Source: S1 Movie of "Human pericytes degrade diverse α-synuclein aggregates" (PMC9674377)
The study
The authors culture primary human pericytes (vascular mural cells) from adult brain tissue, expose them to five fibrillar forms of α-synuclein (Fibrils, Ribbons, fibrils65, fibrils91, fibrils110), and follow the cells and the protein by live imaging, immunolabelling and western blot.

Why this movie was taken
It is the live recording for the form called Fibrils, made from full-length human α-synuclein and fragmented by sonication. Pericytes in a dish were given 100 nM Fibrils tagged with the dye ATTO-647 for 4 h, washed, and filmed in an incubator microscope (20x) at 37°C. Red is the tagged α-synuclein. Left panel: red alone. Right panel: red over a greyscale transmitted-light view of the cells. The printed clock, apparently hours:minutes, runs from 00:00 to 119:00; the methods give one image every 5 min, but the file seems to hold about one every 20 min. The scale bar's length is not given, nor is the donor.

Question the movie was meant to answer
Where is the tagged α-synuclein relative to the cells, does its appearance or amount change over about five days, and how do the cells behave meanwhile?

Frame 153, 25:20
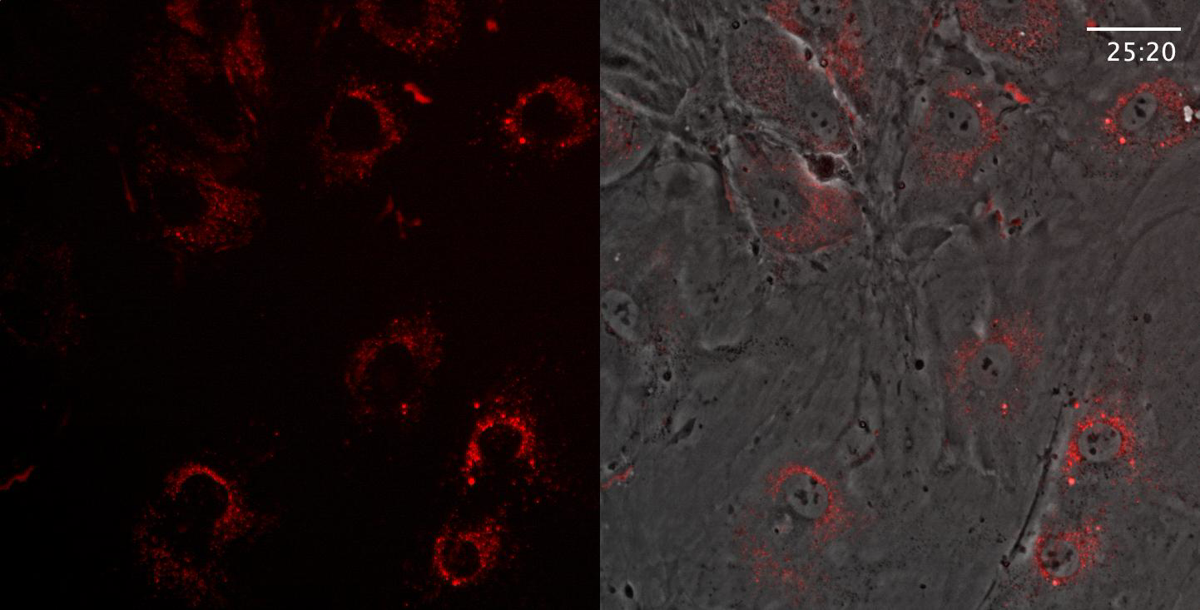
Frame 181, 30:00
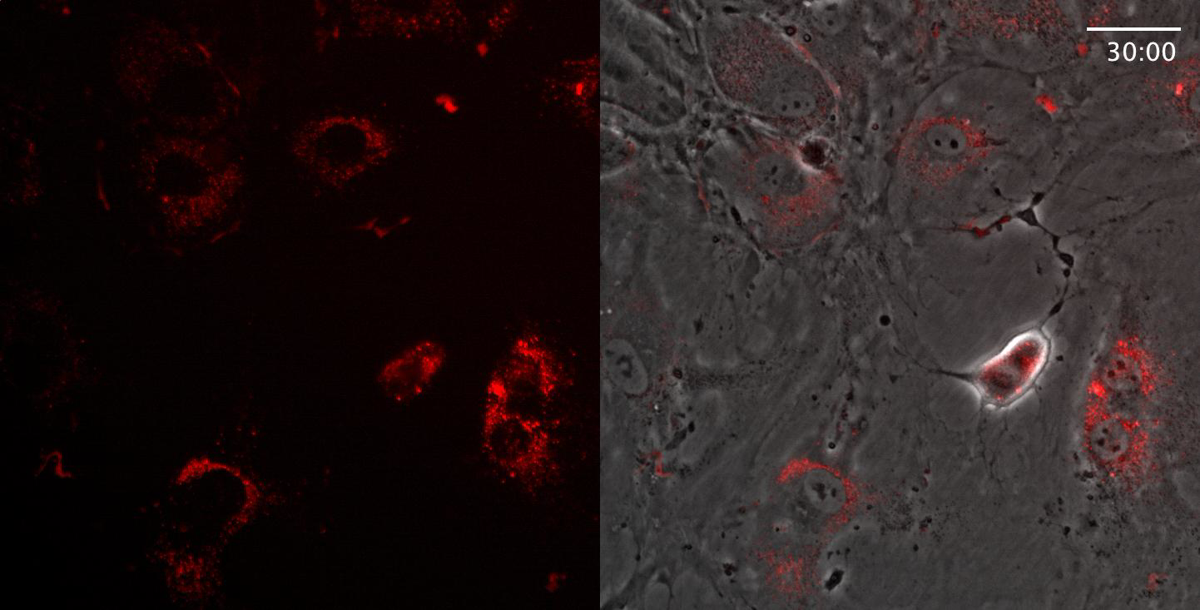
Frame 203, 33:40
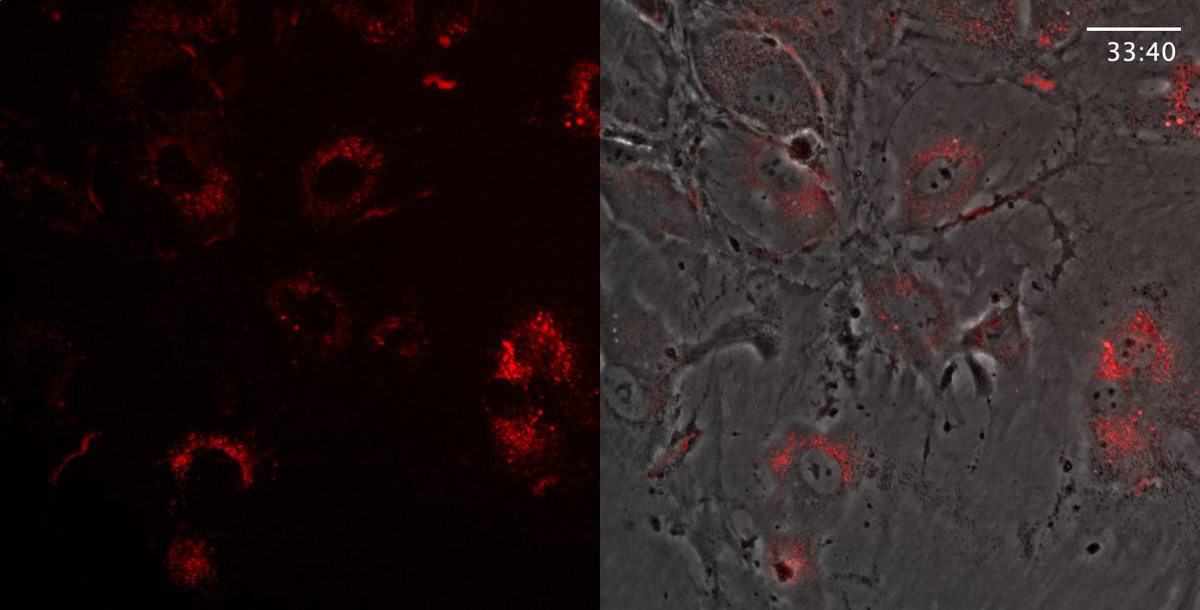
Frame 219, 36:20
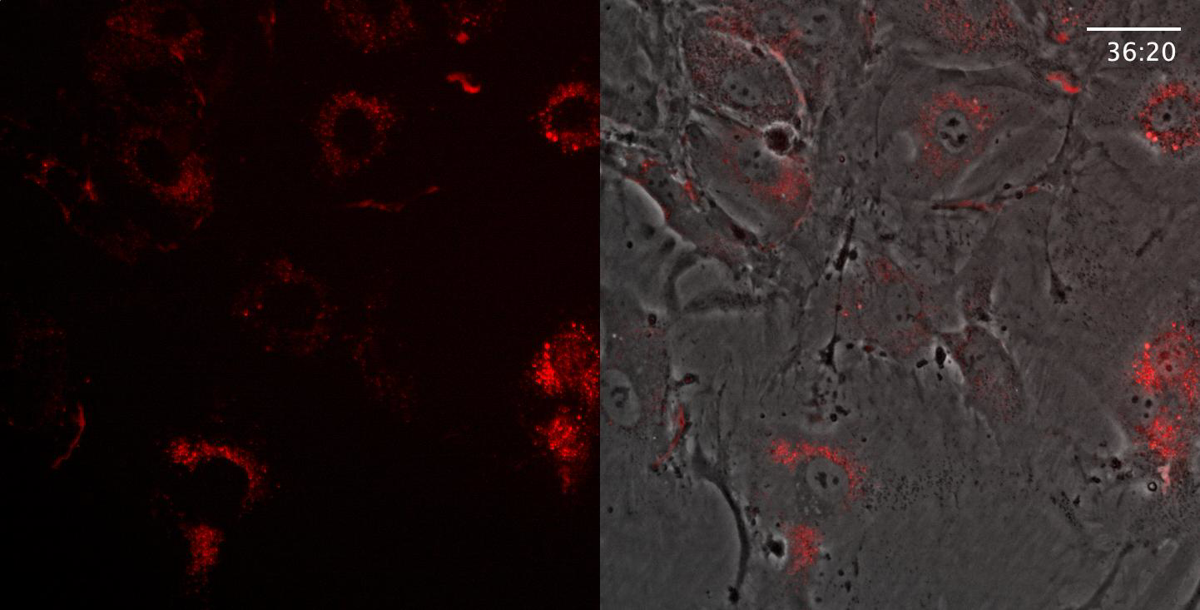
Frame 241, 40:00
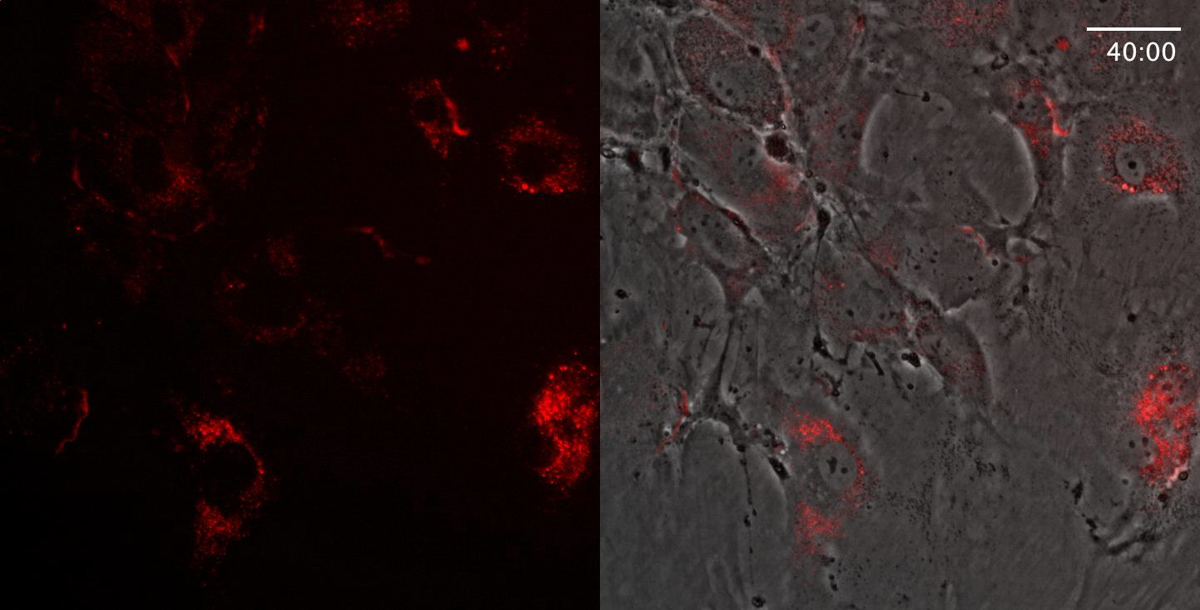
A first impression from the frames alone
The detached body behaves as a soft, folding strand under cell traction and keeps its label for four days. Seen: after joining, the body is elongated. It becomes S-shaped around the neighbouring division (37:20-40:00), then hooked and compact (45:00-57:40), and lengthens again by 119:00. It keeps a constant total from about 25 h while cells fade. A rigid clump should not fold like this. Inference: fibrils may coat a flexible carrier such as cell-assembled matrix, a retraction-fibre remnant or a membrane tube. From other work, α-synuclein fibrils bind heparan sulphate proteoglycans, so matrix capture is plausible. It would form a reservoir that adjacent pericytes do not visibly clear.

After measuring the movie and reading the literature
Tagged α-synuclein forms a bendable, long-lasting strand
In one dish of human brain pericytes, a strand of dye-tagged α-synuclein joined from two pieces, moved with its surroundings, folded and partly unfolded, and kept its dye for four days while the tagged protein in the field as a whole faded.

The claim that most needs testing, that cell traction folds the strand, is not shown. Texture strain along the strand does not predict its lengthening in either of two strands (rho 0.04, null 0.11), and no force, surface or matrix test can be made on a movie.

What is seen is clear but rests on two strands in one dish. In S1 two labelled pieces meet at about 17-20 h, and the joined body is followed in every kept frame to 119 h. It is straight at 20 h, S-shaped by 36 h, hooked at 44 h, doubled up at 48-66 h, and longer again by 119 h. Its major axis goes from about 43 to 23 and back to 32-36 pixels at an area near 200-237 pixels. An apparent loss of label at 37-41 h was segmentation splitting. A second strand goes from hairpin to straight.

The body's total is flat, rising about 7%, while red summed over the field falls about threefold. Simple bleaching is therefore unlikely to explain most of that fall, though unquenching could hide some, and cells divide and leave. The second strand's total rises by about 40%, a warning that these totals are not calibrated.

Both strands move with the texture around them (r 0.31-0.59), not with distant texture or each other. Shape changes more when the surroundings move more, weakly for the body and more strongly for the second strand, but both slow with time. During a neighbour's division a retraction fibre reaches the body, which stays outside that cell. Carriage by the surroundings is supported; folding by traction and extracellular location are inferred.

A carrier is not required: fragments are short (Fig 1A), so the body is already a multi-fibril assembly that may bend by itself.

In the other movies a folding strand appears in 0 of 4 viewed; a compact body with lasting label was tracked in S2, and similar ones seen by eye in S3 and S5.

The paper partly has this. It reports elongated fibres at late times, and S1 Fig shows long, curved, branching strands at 2 days with Fibrils but not with monomer. Their live movement, joining and lasting label are what is left, beside known surface sticking and membrane clustering. I rate it a new case of a known kind, of moderate interest. Surface quenching with fibronectin, heparan sulphate and membrane staining would decide.

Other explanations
1) Self-cohesive assembly of sonicated short fibrils with no carrier. For: fragments are short (Fig 1A), and two pieces joined. It undercuts 'a rigid clump should not fold, so a flexible carrier is needed'. Not excluded (about 35%). 2) Intracellular, inside a thin cell process. For: from about 80 h it overlies a cell body with no visible boundary; Fig 1K shows other α-syn internalised at 24 h. Against: stays outside the rounded cell and keeps one identity as perinuclear rings pass. About 20%. 3) Projection of a stiff curved rod. For: single-plane imaging, and the failed strain test leaves the cause of the fold open. Against: straight, S, hook and doubled outlines, area conserved, width up when compact. About 10%. 4) Drift, focus or segmentation: drift rejected; splitting found and corrected; focus may explain the rises in total. Under 5% for the shape change. 5) Flat label from clipping or unquenching: clipping small; unquenching cannot be excluded.

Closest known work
Nearest opened: PMC9674377 (source; passages and figures): the same strands as fixed end points, including curved branching ones at 2 days; left as new is their live behaviour only (2 strands, 1 movie). PMC7837481 (opened by passages): PFFs stick to cell surfaces and must be removed or quenched to judge uptake; no strands followed for days. PMC7091477 (opened by passages): the same five polymorphs bind and cluster on neuronal plasma membrane; no folding strand. Listing only: PMC5566500, PMC12501064 (heparan sulphate in α-syn uptake); PMC8471655, PMC4539566 (viscoelastic or force-bearing fibronectin matrix); PMC9924949 (medin amyloid and vascular smooth muscle matrix). No paper found on live folding of an α-syn strand, but only seven title and abstract searches.

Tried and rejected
Folding driven by local stretch along the body: tested in both strands and not supported (coarse patches, one-pixel steps, 223-247 left out for the body because of splitting, so a weak negative that misses the division). Division as the cause of the fold: not shown; S-shaped already at 36.3 h, tightest at 44-48 h. Stage drift. Loss of half the label at 37-41 h: segmentation (32 against 40). Clipping. Correlation from the body's own image: masked, r falls from 0.82/0.90 to about 0.5 but stays above null. A first flow script failed.

